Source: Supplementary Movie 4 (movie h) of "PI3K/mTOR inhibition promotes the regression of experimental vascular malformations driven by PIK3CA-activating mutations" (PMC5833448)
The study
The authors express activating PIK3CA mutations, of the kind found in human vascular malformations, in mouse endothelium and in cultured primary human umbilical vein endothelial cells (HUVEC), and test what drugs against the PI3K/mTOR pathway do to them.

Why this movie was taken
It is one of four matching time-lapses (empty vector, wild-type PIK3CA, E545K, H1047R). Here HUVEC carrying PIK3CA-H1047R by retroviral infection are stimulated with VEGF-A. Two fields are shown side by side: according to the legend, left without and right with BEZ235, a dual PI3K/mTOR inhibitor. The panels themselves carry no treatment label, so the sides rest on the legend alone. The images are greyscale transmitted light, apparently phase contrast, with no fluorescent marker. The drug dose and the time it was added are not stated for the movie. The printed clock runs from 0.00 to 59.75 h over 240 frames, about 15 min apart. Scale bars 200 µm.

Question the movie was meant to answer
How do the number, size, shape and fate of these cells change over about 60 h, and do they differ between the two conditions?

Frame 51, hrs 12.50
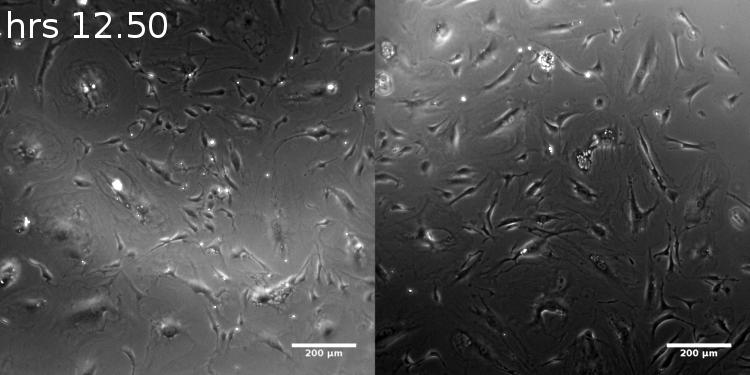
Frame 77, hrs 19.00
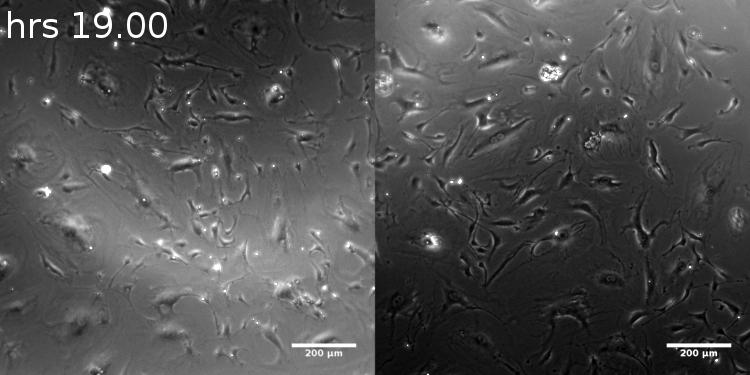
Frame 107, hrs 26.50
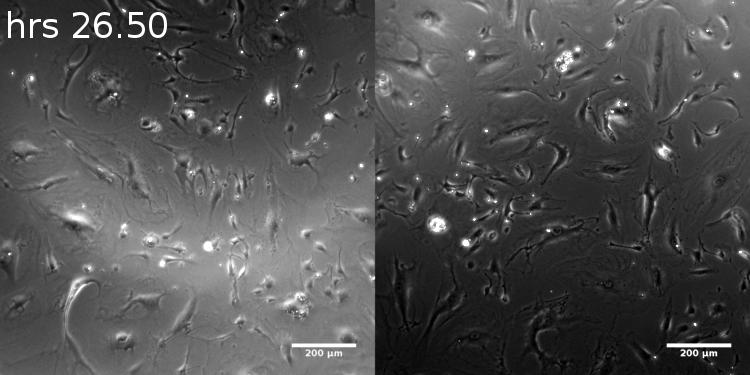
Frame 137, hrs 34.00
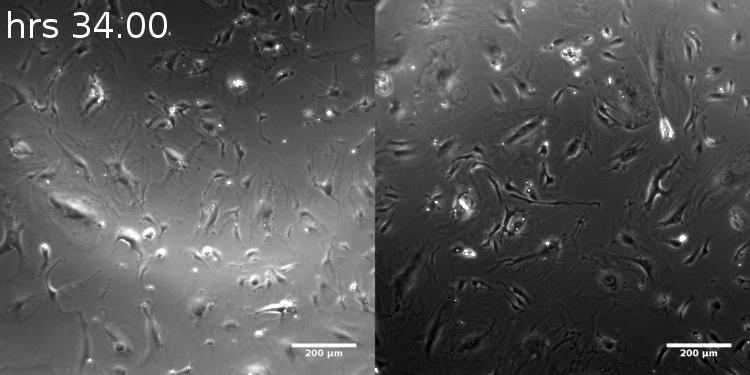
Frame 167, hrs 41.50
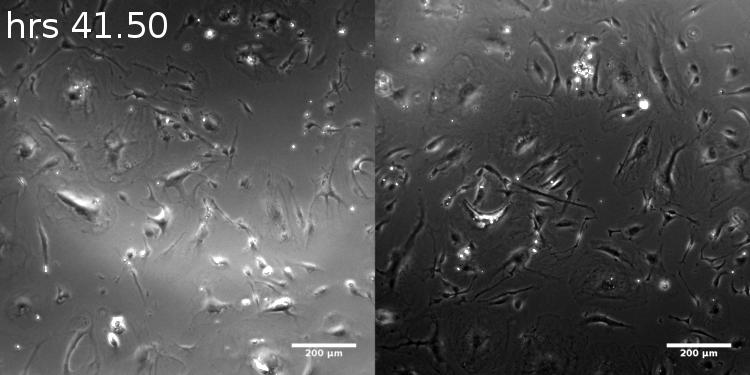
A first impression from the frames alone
PIK3CA-H1047R cells persist better with the PI3K/mTOR inhibitor than without it. Seen: in the counts in my notes, both fields start near 60 spread bodies and reach about 70 by 10 h. They then part to about 50 without drug and 70 with BEZ235, and refractile material covers nearly twice the area without drug. This is the reverse of a simple cytotoxic or cytostatic drug effect. In the companion counts, E545K goes the same way, while empty vector and wild-type PIK3CA do not benefit. Inference: excess p110α output may itself limit endothelial survival or attachment, so dampening it restores fitness. The late onset fits accumulated stress better than acute toxicity. Limits: one field per condition, panel side known only from the legend, uneven light in the untreated field, and rough counting.

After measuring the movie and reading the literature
Drug and control panels look swapped in movie
In the PIK3CA-H1047R movie the right-hand field ends with somewhat more cells, and after 10 h it shows 23 of the 25 clear cell divisions, whereas the paper says the drug assigned to that side stops division, so the two panels were probably exchanged relative to the legend rather than the drug protecting the cells.

The first reader saw H1047R endothelial cells persist better in the right field, assigned by the legend to BEZ235, and suggested that dampening p110alpha restores fitness. The test that would settle which side had drug, the original labels, cannot be run: the panels are unlabelled.

The persistence difference is partly real. Soma counts are equal at 10 h (98 left, 95 right), similar at 45 h (86, 90) and apart at 59 h (60, 86). A middle threshold gives 37 against 45, the strictest 20 against 20. The lower left field visibly empties. Refractile material is 1.5-fold higher on the left at the end only. Uneven light exaggerates brightness-relative counts.

Division is more telling. I shuffled candidate rounding events without side labels and required two daughters. H1047R gave 9 left and 31 right. Sides matched in the first 10 h, 7 and 8; afterwards 23 of 25 were on the right (p=2e-5). A relaxed scan added one on the left; counting all uncertain calls gives 8 against 30. The right field is therefore the proliferating one.

The paper says the reverse should hold: in these movies BEZ235 kills senescent cells and stops the others proliferating. EdU agrees, about 54% without and 4% with drug for H1047R, and untreated mutants outgrow controls.

Of three companion movies, E545K repeats the pattern, 7 left and 27 right. Wild type is the other way round, fitting the legend: 17 left, 7 right, none on the right after 15.2 h. That early division then arrest resembles the H1047R left field. Empty vector, 9 and 6, cannot assign sides.

I infer, at about 80%, that the H1047R and E545K panels are exchanged relative to the legend. Several results weigh against it. Right-hand divisions are fewer than 54% EdU per day would predict. E545K sides already differ early and show no significant early-to-late shift (p=0.39). Refractile area does not follow the proposed drug side across movies. There is one field per side and one reader, and I did not count large cells or track deaths.

The protective reading keeps about 6%: it needs untreated mutants almost to stop dividing, against the source paper and against reports that BEZ235 increases HUVEC death and that H1047R raises endothelial proliferation. What remains is drug action the authors already describe, plus a probable labelling error in two movies. The claim covers only these fields.

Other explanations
1. Legend correct; BEZ235 truly sustains mutant cells (about 7%). For: the legend; residual pAkt and unreduced pS6 in mutants under BEZ235 (Fig. 5a). Against: untreated VEGF-stimulated H1047R cells would show 2 of 25 late divisions, against Figs 3a, 3b and 5b and the text on the movies.
2. Legend correct but fields unrepresentative: local density, medium, focus or light harms the left field (about 10%). For: one field per side, uneven light, E545K sides differing early. Against: same direction in both mutants; 7 vs 8 early divisions in H1047R; right fields still divide more than BEZ235 EdU would suggest.
3. Brightness artefact alone (about 3%). For: relative thresholds exaggerate; 20/20 at the strictest threshold. Against: division calls (23 of 25), visible emptying on the left, and E545K, where the darker-background left field (62.4 vs 80.0) declines.
4. Mutants resist BEZ235: could explain the right field but not the left field's arrest; included in 1 and 2.

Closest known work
Nearest, opened in part: PMC5833448 (source), same cells, drug and outcome as the left H1047R panel; differs because the legend assigns that panel to no drug. What is left as new is only the mismatch between legend and movie, not biology. PMC3348043 (opened in part): in HUVEC, BEZ235 blocks VEGF-induced Akt phosphorylation, moderately increases apoptosis and increases necrosis; same direction, no PIK3CA mutant. PMC9260211 (opened in part): Pik3ca-H1047R raises endothelial proliferation and an AKT inhibitor lowers it; different inhibitor, opposite to the first reader's idea. PMC6316814 (abstract in search only): toxicity from oncogenic kinase over-signalling; nearest in concept to the first reader's idea, different system. No correction notice turned up in one search.

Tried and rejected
Brightness-relative soma, coverage and refractile measures are confounded by the twofold background difference; replaced by absolute thresholds, whose effect size still depends on threshold. Automatic blob counts were unspecific, hundreds of candidates per side; replaced by strip reading. Refractile area was rejected as a drug or death marker because its side order differs between movies. Early/late shift is significant in H1047R (Fisher p=0.008) but not E545K (p=0.39), so for E545K only the late total is used (4 vs 20, p=0.0015). Wild-type and empty-vector strips used a stricter filter; under it the mutant totals are 8 vs 30 and 6 vs 21. Individual deaths and large cells were not tracked.

